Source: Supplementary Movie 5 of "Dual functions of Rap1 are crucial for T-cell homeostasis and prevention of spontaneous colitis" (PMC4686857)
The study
The authors remove or alter Rap1 in a mouse pro-B cell line (BAF, carrying human L-selectin and the integrin LFA-1) and in mouse T cells, and test what this does to adhesion, rolling under flow, cell shape and tissue homing.

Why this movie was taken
It is the control for a comparison with Rap1-knockdown cells, filmed in a separate movie. The cell should be a BAF control cell (scrambled shRNA), filmed under static conditions without chemokine. In this experiment cells expressed LifeAct-mCherry, a marker of polymerized actin, and were imaged by confocal microscopy. The frames are greyscale, single panel, and have no channel label, so it is unsure whether they show transmitted light, fluorescence or both. A printed clock runs from 0 to about 552 s over 100 frames, about 5.6 s apart. The printed z value is a stage position. No scale bar is visible.

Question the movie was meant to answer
Does the outline of an unstimulated control cell change over time, and if membrane protrusions form, how many, how large and how long-lasting are they?

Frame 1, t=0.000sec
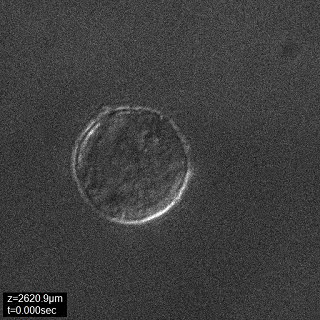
A control BAF pro-B cell is resting here without chemokine or flow, and its shape depends mainly on its cortex. This thin shell of actin filaments lies under the plasma membrane. In lymphocytes generally, myosin II tenses the cortex and ERM proteins tether the membrane to it, so cytoplasmic pressure rounds the cell. Protrusions form where actin polymerization pushes the membrane out, or as blebs where tethering fails. Rap1 switches between GDP- and GTP-bound forms. Chemokine normally raises Rap1-GTP, which helps activate LFA-1 for adhesion and promotes polarization. With normal Rap1 levels expected, this cell gives the baseline for asking whether Rap1 also governs the resting surface.

At this moment the cell is unpolarized: its outline is nearly circular, with no leading edge, uropod or large protrusion. The membrane is not perfectly smooth, since opposite the brightest rim a second arc runs just inside the edge, ending near a slight bump. This could be a shallow membrane fold or low bleb separating from the cortex, or simply an optical edge. The shaded, relief-like rim suggests transmitted light, so its bright arc cannot be read as concentrated F-actin. One frame cannot show whether the bump is growing, shrinking or stable.

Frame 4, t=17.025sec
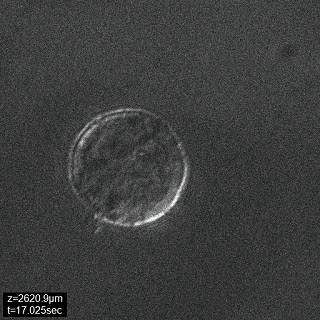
The control cell's surface is not static: within 17 s one small irregularity flattens and another forms elsewhere, while the body stays round and unpolarized. The earlier bump sharpened slightly at about 6 s, then was gone by 11 s, leaving a smooth arc. Cortical actin and myosin II probably pulled the membrane back, although a slight roll of this loosely held cell could also carry a bump out of focus.

About a quarter of the way round the circumference, a faint projection appears at 11 s and by 17 s reaches roughly a seventh of the cell's diameter. It could be a slender actin-supported process, such as a microvillus or filopodium, or a small bleb whose sides show better than its tip. Without a readable LifeAct signal, the two cannot be separated.

The inner arc outlasts the bump and now follows more of the edge, so the earlier fold or bleb reading looks unlikely; it may be the boundary of the large nucleus or an optical edge.

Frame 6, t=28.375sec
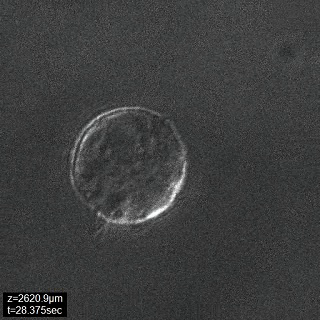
The control cell keeps its slender process and lengthens it rather than retracting it, so this protrusion has lasted at least 17 s, longer than the 11 s in which the first bump vanished. From 17 to 28 s it stays straight and narrow while growing from about a seventh to nearly a fifth of the cell's diameter. A bleb would usually swell into a rounded dome and then be drawn back as actin reassembles beneath it, so a microvillus- or filopodium-like process, pushed out and held up by bundled actin, now seems more likely. At 22.7 and 28 s it shows two roughly parallel lines, which could be its two sides or a pair of neighbouring processes. It looks fainter as it lengthens, so it may be tilting slightly out of focus, but it is not shortening.

Elsewhere the outline becomes slightly angular, with short flatter stretches on the far side of the cell. Small local differences in cortical tension could cause this, but the change is near the limit of what can be resolved. The body remains round and unpolarized.

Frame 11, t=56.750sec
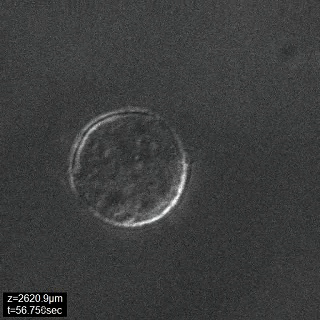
The control cell loses its slender process and returns to a nearly smooth, round outline, so this protrusion was transient. At 34 s the process is still near its full length, about a fifth of the cell's diameter, and stands on a small pointed base. By 40 s only a nub remains, and by 45 s the membrane there is flush. It was therefore visible for about 23 s, and most of its length went in under 6 s. Such a quick loss that still leaves a nub suggests that its actin core collapsed or was drawn into the cortex while membrane tension flattened the base. The shaft tilting out of focus first would look similar. A granule holding its place from 45 to 57 s argues against much rolling of the whole cell after the loss.

The flatter stretches also round out, as expected if cortical tension evens out. No clear new protrusion follows by 57 s, so this resting cell has so far made only small, isolated ones and shows no polarity. The inner arc lengthens alongside the edge, which favours a focus-dependent optical edge over the nuclear boundary suggested earlier.

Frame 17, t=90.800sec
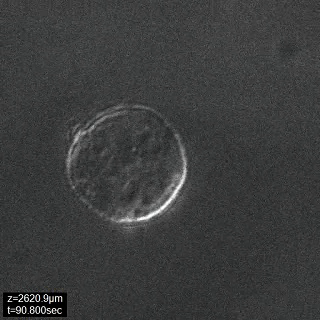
The control cell starts making protrusions again, after its outline stayed almost smooth until about 68 s. A faint roughness appears at 74 s on the side with the double arc, becomes a small bump by 79 s, and by 91 s stands out as a stubby projection with a notch at its base, less than a tenth of the cell's diameter. It has persisted for at least 11 s and is shorter and broader than the earlier slender process. Local actin polymerization or a small bleb over a weakened patch of cortex could produce it. Its layered edge suggests a ruffle or fold, but diffraction could add such lines.

The opposite side flattens briefly at 68 to 74 s, then rounds again, probably as cortical tension redistributes. Fainter fringes outside the edge may be out-of-focus processes, too weak to count. The inner arc bends where the bump forms, which fits an optical edge of the surface better than the nucleus. The cell shifts slightly as a whole, but a central granule keeps its place inside it, so the bump probably formed in view rather than being rolled into focus. The body stays round and unpolarized.

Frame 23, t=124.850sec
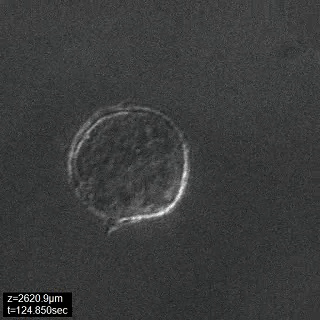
The control cell now makes several protrusions at once, and one starts to deform its outline. The stubby bump rounds into a small loop at 96 s, shrinks by 102 s and is nearly flush by 108 s, a life of roughly 25 s that fits a small bleb or ruffle being reabsorbed. A second, tiny process appears at about 102 to 108 s, peaks near 113 s and is gone by 125 s.

The third emerges at about 102 s and keeps growing, reaching roughly an eighth of the cell's diameter as a pointed spike. From 119 s the membrane on one flank flattens, then turns slightly concave, giving a teardrop shape. A pressure-driven bleb should bulge, so this tenting suggests a stiff actin-supported process, or a tip stuck to the substrate while the cortex pulls away. A central granule stays in place, arguing against much rolling. One spike does not establish polarity.

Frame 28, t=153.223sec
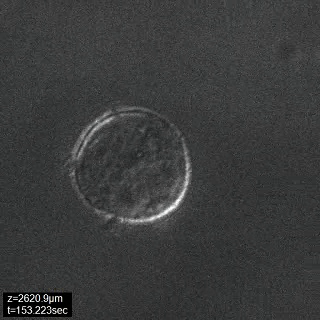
The control cell lets go of the tented membrane and restores its round outline, but a slender process remains at the same base. The spike still stands at 130 s with its flank slightly concave. By 136 s only a short nub is clear, and the flank straightens and then bulges outward by 147 to 153 s. The tented membrane therefore lasted about 30 s and relaxed in roughly 20 s, probably because the pull on it ended and cortical tension and cytoplasmic pressure rounded the surface again.

A thin, dark streak stands out from this base at 142 to 148 s, roughly a ninth of the cell's diameter and so almost as long as the spike, and weakens at 153 s. It is most simply the same process, seen with different relief contrast after tilting through focus, although a second process from the same site is possible. A core that outlasts the membrane web fits an actin-supported process or a membrane tether better than a bleb, though its darkness reveals nothing about actin. Rolling is an unlikely cause, since the central granule holds its place.

Meanwhile a new, tiny process appears at about 142 s where the double arc ends, and roughens the edge there through 153 s. New protrusions thus keep arising at separate sites, without polarity.

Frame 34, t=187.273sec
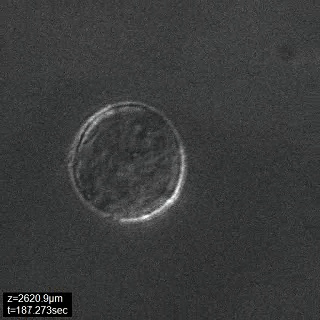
The control cell reabsorbs its last protrusions and is almost smooth and round again by 187 s. The tiny process at the end of the double arc sharpens into a short point at 159 to 165 s, when the membrane on one flank runs nearly straight toward it. It then shortens to a rounded nub at 176 s, is barely visible at 182 s and is gone by 187 s, a life of about 40 s. Pointed growth followed by shortening fits an actin-supported process whose core disassembles or is drawn into the cortex, though a tether is also possible.

The dark remnant of the earlier spike still marks its base faintly at 165 to 176 s before disappearing. If it is the same structure, that spike occupied its site for at least 50 s and perhaps 70 s, making it the longest-lived process so far. A stretch on the opposite side flattens around 170 to 176 s and rounds again, probably through shifting cortical tension. The central granule blurs but keeps its place while another comes into view near the edge, so a small focus change may have hidden the last traces, whereas rolling is unlikely. No polarity develops.

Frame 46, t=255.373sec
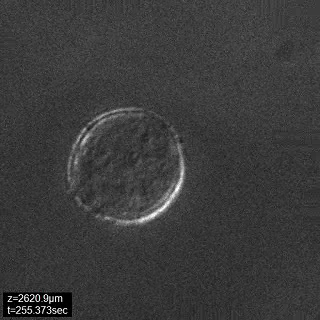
The control cell extends its longest protrusion so far and then loses it. A short process appears by 210 s below the double arc and by 221 s is a thin, straight spike about a quarter of the cell's diameter. Such fast, narrow growth suggests polymerizing bundled actin, as in a filopodium or long microvillus, rather than a rounded bleb, although a process swinging into focus would also seem to lengthen. Between 216 and 227 s it swings by some 40 degrees toward the cell surface while keeping most of its length, so its tip is probably free and it is not a taut tether. Only then does it shorten, with a curved remnant at 233 to 238 s. At 244 s only a stub remains on a pointed base between flattened flanks.

By 255 s the spike is gone after roughly 35 to 45 s, but the edge there is broken, with a small rounded body just inside. This could be the folded base, a process seen end-on or a vesicle. The far side flattens at 244 s and rounds again, while small irregularities come and go at the upper shoulder, on the side away from the double arc, around 204 to 216 s. The cell remains unpolarized.

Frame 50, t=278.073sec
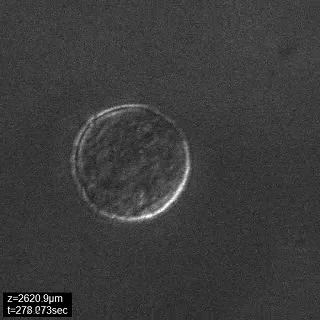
The control cell repairs the irregular edge left by its longest spike and goes quiet, with no clear new protrusion for about 23 s. At 261 s the rounded body inside the former base is only a faint dark patch. By 267 s it can no longer be made out, and the broken rim closes progressively into a continuous, smooth curve by 278 s. A folded base flattening as cortical tension evens out would explain this better than a lasting vesicle, although a vesicle or end-on process could simply have left focus. The cell drifts slowly as a whole, but its central granule keeps its place, so the repair is unlikely to be an effect of rolling.

From 267 s the surface keeps a shallow corner on the upper part of the double arc, near where the stubby projection formed at 79 to 96 s. This may be a slight local difference in cortical tension, but nothing grows from it yet. Bursts of protrusion thus alternate with smooth periods, as at 45 to 68 s, and the cell stays round and unpolarized.

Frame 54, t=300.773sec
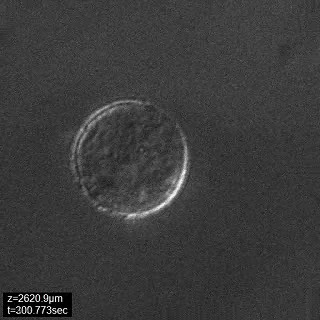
The control cell ends its quiet spell with a brief protrusion at one site, then roughening at another. By 284 s the edge breaks at the shallow corner on the upper part of the double arc, and a faint, short projection leans outward. It fades by 289 s, the notch narrows by 295 s, and the contour there is smooth by 301 s. The corner therefore marked a coming protrusion site, perhaps a patch where the cortex or its membrane tethers were weak. A low fold or small bleb fits as well as an actin-driven process, and its life of about 10 s is among the shortest so far.

From 289 s the edge roughens between the double arc and the brightest rim. By 295 s a small step juts out where that rim begins, close to where the first slender process and the tented spike stood, and it persists at 301 s with a faint haze outside, possibly an out-of-focus process. The central granule keeps its place but blurs, so a focus shift could contribute while large rolling is unlikely. The cell remains round and unpolarized.

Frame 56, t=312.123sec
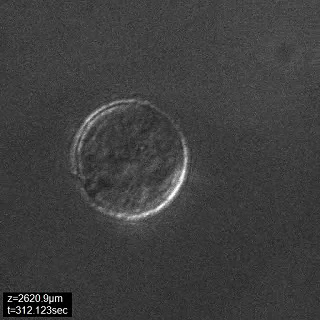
The control cell smooths one irregular patch while its outline changes at two other sites, so its cortex keeps remodelling locally without polarizing. The small step where the brightest rim begins is lower at 306 s and flush by 312 s, giving it a life of roughly 11 to 17 s. The roughened edge beside it also becomes a nearly continuous curve. Reattachment of a low fold or small bleb to the cortex would explain this, with tension flattening the membrane. The haze outside remains, so it is probably optical or out of focus rather than part of the step.

By 312 s the outer edge breaks off in a small notch at the lower end of the double arc, near where the longest spike and an earlier tiny process stood. The upper shoulder, on the side away from the double arc, forms a corner beside a flatter stretch. This is a different place from the projection at 284 s, whose contour on the double arc is still smooth. No process extends from either site, so uneven cortical tension could account for both.

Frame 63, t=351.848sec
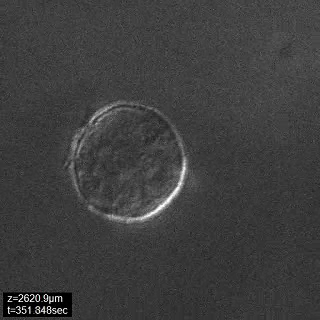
The control cell enters another active phase, with its membrane becoming irregular at two separate sites. Some earlier irregularities lead nowhere: the notch at the lower end of the double arc fades by about 323 s, and the upper shoulder rounds by 329 s, then is angular beside a flatter stretch at 340 s and rounds again by 352 s. This repeated change without outgrowth fits shifting cortical tension.

Beside the start of the brightest rim, the edge sharpens at 329 s and a small nub sits there from 335 to 346 s. It is a low step by 352 s, so it may be a small bleb or short process being reabsorbed. On the upper part of the double arc, where a projection broke the edge at 284 s, a corner returns by 318 to 323 s and deepens into a step by 335 s. By 352 s the step has become a break, with a low flap hugging the surface below it and a thin, short tip pointing outward. An actin-supported ruffle, or a slender process lying along the membrane, fits better than a domed bleb. The finer interior texture has changed, but the central granule remains in nearly the same place, so rolling is at most slight. The body remains round and unpolarized.

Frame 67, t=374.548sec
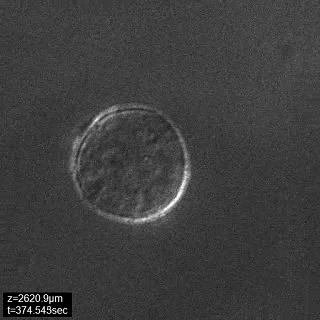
The control cell takes back the thin tip but keeps the low flap beside it, so two structures that arose at one site now behave differently. The tip is a short stub by 357 s, only a notch by 363 s and nearly flush by 369 s, probably as its actin core disassembles or is drawn into the cortex. The flap still hugs the surface at 374 s, at least 22 s after it became clear. A raised membrane fold held by actin would explain this persistence better than a bleb, although optical layering along this edge makes its true height uncertain.

The low step where the brightest rim begins flattens by 357 to 363 s. A second layered thickening then ends in a small step nearer the top of the cell, hinted at by 363 s and clearer at 374 s, so the membrane there may also be folding. A small interior granule holds its place from 357 s, which argues against much rolling. The body remains round and unpolarized.

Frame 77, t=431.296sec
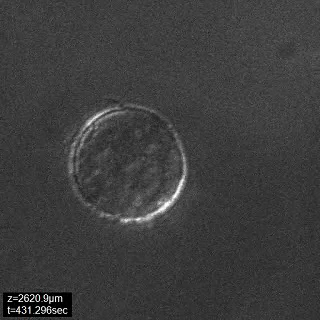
The control cell smooths out its flap and second fold, then roughens its membrane elsewhere, so activity moves around the surface rather than settling into a front. By 386 s the flap has merged into a nearly even double contour, giving it a life of about 22 to 34 s. A membrane fold flattening as its actin support is dismantled and cortical tension evens out would fit.

At 386 s a step appears at the end of the brightest rim nearest the upper shoulder. It sharpens into a small nub at 391 s, lowers by 403 s and is flush by 414 s, so this low bleb or short process lasted under 40 s.

From 403 s the edge between the rim's other end and the double arc becomes uneven, and by 431 s it is broken into offset segments, suggesting several small folds or short processes. A notch also forms at the top. The interior granule grows faint by 426 to 431 s but is still at the same place, so a small focus change may sharpen the latest roughness, while rolling is unlikely. The body stays round and unpolarized.

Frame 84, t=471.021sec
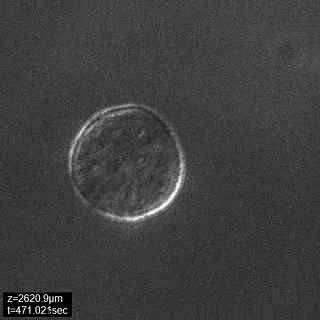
The control cell clears the roughened patch left from the last note and returns to a nearly smooth contour, ending this active phase without building a lasting protrusion. The offset step where the brightest rim begins is still distinct at 443 s, but by 454 s the segments have joined into one curve, and the edge there is even by 471 s. The roughness therefore lasted about 40 to 50 s, longer than most single processes. Small folds or short processes flattening under cortical tension, as their actin support is dismantled, would explain this. The notch at the top also fades.

Meanwhile the flank below the upper shoulder flattens from 443 s and meets the brightest rim at a blunt corner by 454 to 459 s, which softens only partly by 471 s. Uneven cortical tension is a likely cause. The interior granule is clear again from 443 s at the place it held before, and stays there to 471 s, so the smoothing is unlikely to come from rolling. No polarity develops.

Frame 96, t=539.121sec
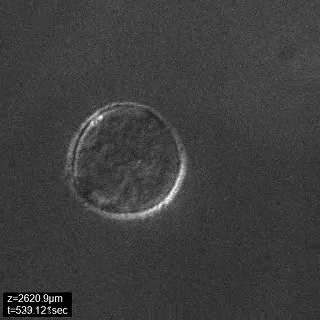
The control cell sends out one more slender process at the lower end of the double arc and takes it back, so protrusion continues late in the recording without leading to polarity. At 494 s there is only faint fuzz there, yet by 499 s a thin, straight spike already reaches roughly a seventh of the cell's diameter, so it grows or swings into focus in under 6 s. It keeps this length at 505 s, is bent and points more directly outward at 511 s, and is a short stub by 516 s, a small step by 528 s and gone by 539 s, a life of about 25 to 45 s. Fast, narrow outgrowth, a free-moving tip and then shortening fit bundled actin, as in a filopodium or long microvillus, better than a domed bleb. The longest spike arose at nearly the same place, so this cortical patch may be prone to them.

The flattened flank and its blunt corner round out, probably as cortical tension evens out. A small ring-like body just inside the double arc, perhaps a vesicle, is visible on and off from 482 s and clearer from 528 s. Its similar position argues against much rolling, though its changing contrast suggests a small focus change.

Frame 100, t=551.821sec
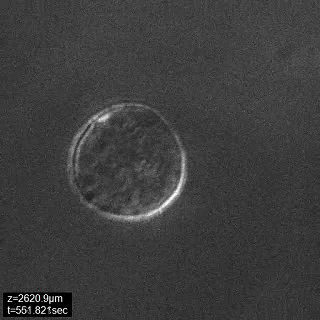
The control cell ends the recording without any clear new protrusion, but its cortex is still adjusting. The upper shoulder flattens progressively, and a small corner forms beyond the lower end of the double arc, probably from uneven cortical tension. A round dark patch becomes distinct just inside that corner. The ring-like body turns into a streak, then a compact spot close against the edge, where the inner arc breaks off. This weakens the vesicle reading: a membrane fold near the surface, or a focus change, fits as well. A central granule keeps its place until about 550 s, so rolling is slight at most.

Across the movie the resting surface is active but small in scale. About seven slender processes, including tiny ones, and some ten low bumps, folds or rough patches arise singly or in clusters. The longest reaches about a quarter of the cell's diameter, and most last 10 to 45 s before reabsorption. No front or uropod forms. Whether Rap1 restrains or supports this activity requires the knockdown cells, and the role of actin remains inferred without a readable LifeAct signal.

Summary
A resting pro-B cell stays round because its actin-myosin cortex, tethered to the membrane, resists cytoplasmic pressure. In this control cell that balance held overall for about 562 s (the last printed time is smeared; the frame before reads 556 s), but the surface kept changing locally. A small bump present at 0 s was gone by 11 s. A slender process grew from 11 s to a fifth of the cell's diameter at 34 s and was lost by 45 s. A cluster followed from 74 s, including a spike that tented the membrane near 125 s; the tent relaxed by about 153 s, while a thin process lingered at its base. The longest process appeared by 210 s, swung sideways between 216 and 227 s, shortened and was gone by 255 s. Low flaps, nubs and folds dominated from about 335 to 450 s, and a last spike came and went between about 494 and 539 s. Smooth periods, such as 45–68 s and 267–278 s, separated the bursts. Narrow growth followed by shortening suggests bundled actin, with low bumps perhaps small blebs or folds, but no readable LifeAct signal confirms this. No front or uropod formed.

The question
Yes, the outline changes, but only locally. About seven slender processes and some ten low bumps, folds or rough patches appeared. The slender ones ranged from under a tenth to about a quarter of the cell's diameter. Most structures lasted 10–45 s; the tented spike's site stayed occupied for at least 50 s. Clear examples are the stubby projection at 91 s, the tented spike at 125 s, the long spike at 221 s and the flap at 374 s; 278 s shows a smooth outline. The movie answers partly: counts and lifetimes are approximate because one focal plane misses processes, small focus changes can hide them, and absolute size lacks a scale bar. Whole-cell rolling is a minor concern, since one central granule stays in nearly the same place almost throughout. The separate movie of a Rap1-knockdown cell looks very different: rounded, domed blebs, some about half the cell's diameter, deform it through most of 333 s. One cell of each kind cannot prove Rap1's role, but the contrast fits other work in which Rap1-GDP activates the kinase LOK and ERM phosphorylation [PMC7413538], which would strengthen membrane-cortex tethering.

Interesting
First, protrusions recurred at three places: the start of the brightest rim (11, 102, 295, 335 and 403 s), the lower end of the double arc (142, 210, 352 and 499 s) and its upper part (79, 284 and 335 s). These could be cortical patches with weak membrane tethering or persistent actin nucleators. Confidence is low to moderate: rolling is unlikely to explain it, but relief contrast probably shows thin processes best in some directions, so others may be missed. Volumetric imaging of labelled ezrin and F-actin would test this.

Second, bursts alternated with smooth periods. Fluctuating cortical tension or Rho-family GTPase activity could synchronize distant sites. Confidence is low, since few bursts were seen and chance clustering is possible. Longer recordings of many cells, with RhoA or Rac biosensors and mild myosin inhibition, would help.

Third, slender processes behaved differently: one tented its base with a concave flank (119–130 s), while another swung by some 40 degrees at nearly full length (216–227 s). The first may have been anchored or stiff, the second free-tipped. Confidence is moderate for the shapes, low for the cause. Non-adhesive and LFA-1-ligand surfaces, combined with LifeAct imaging and reflection-interference microscopy, could separate attachment from actin stiffness.

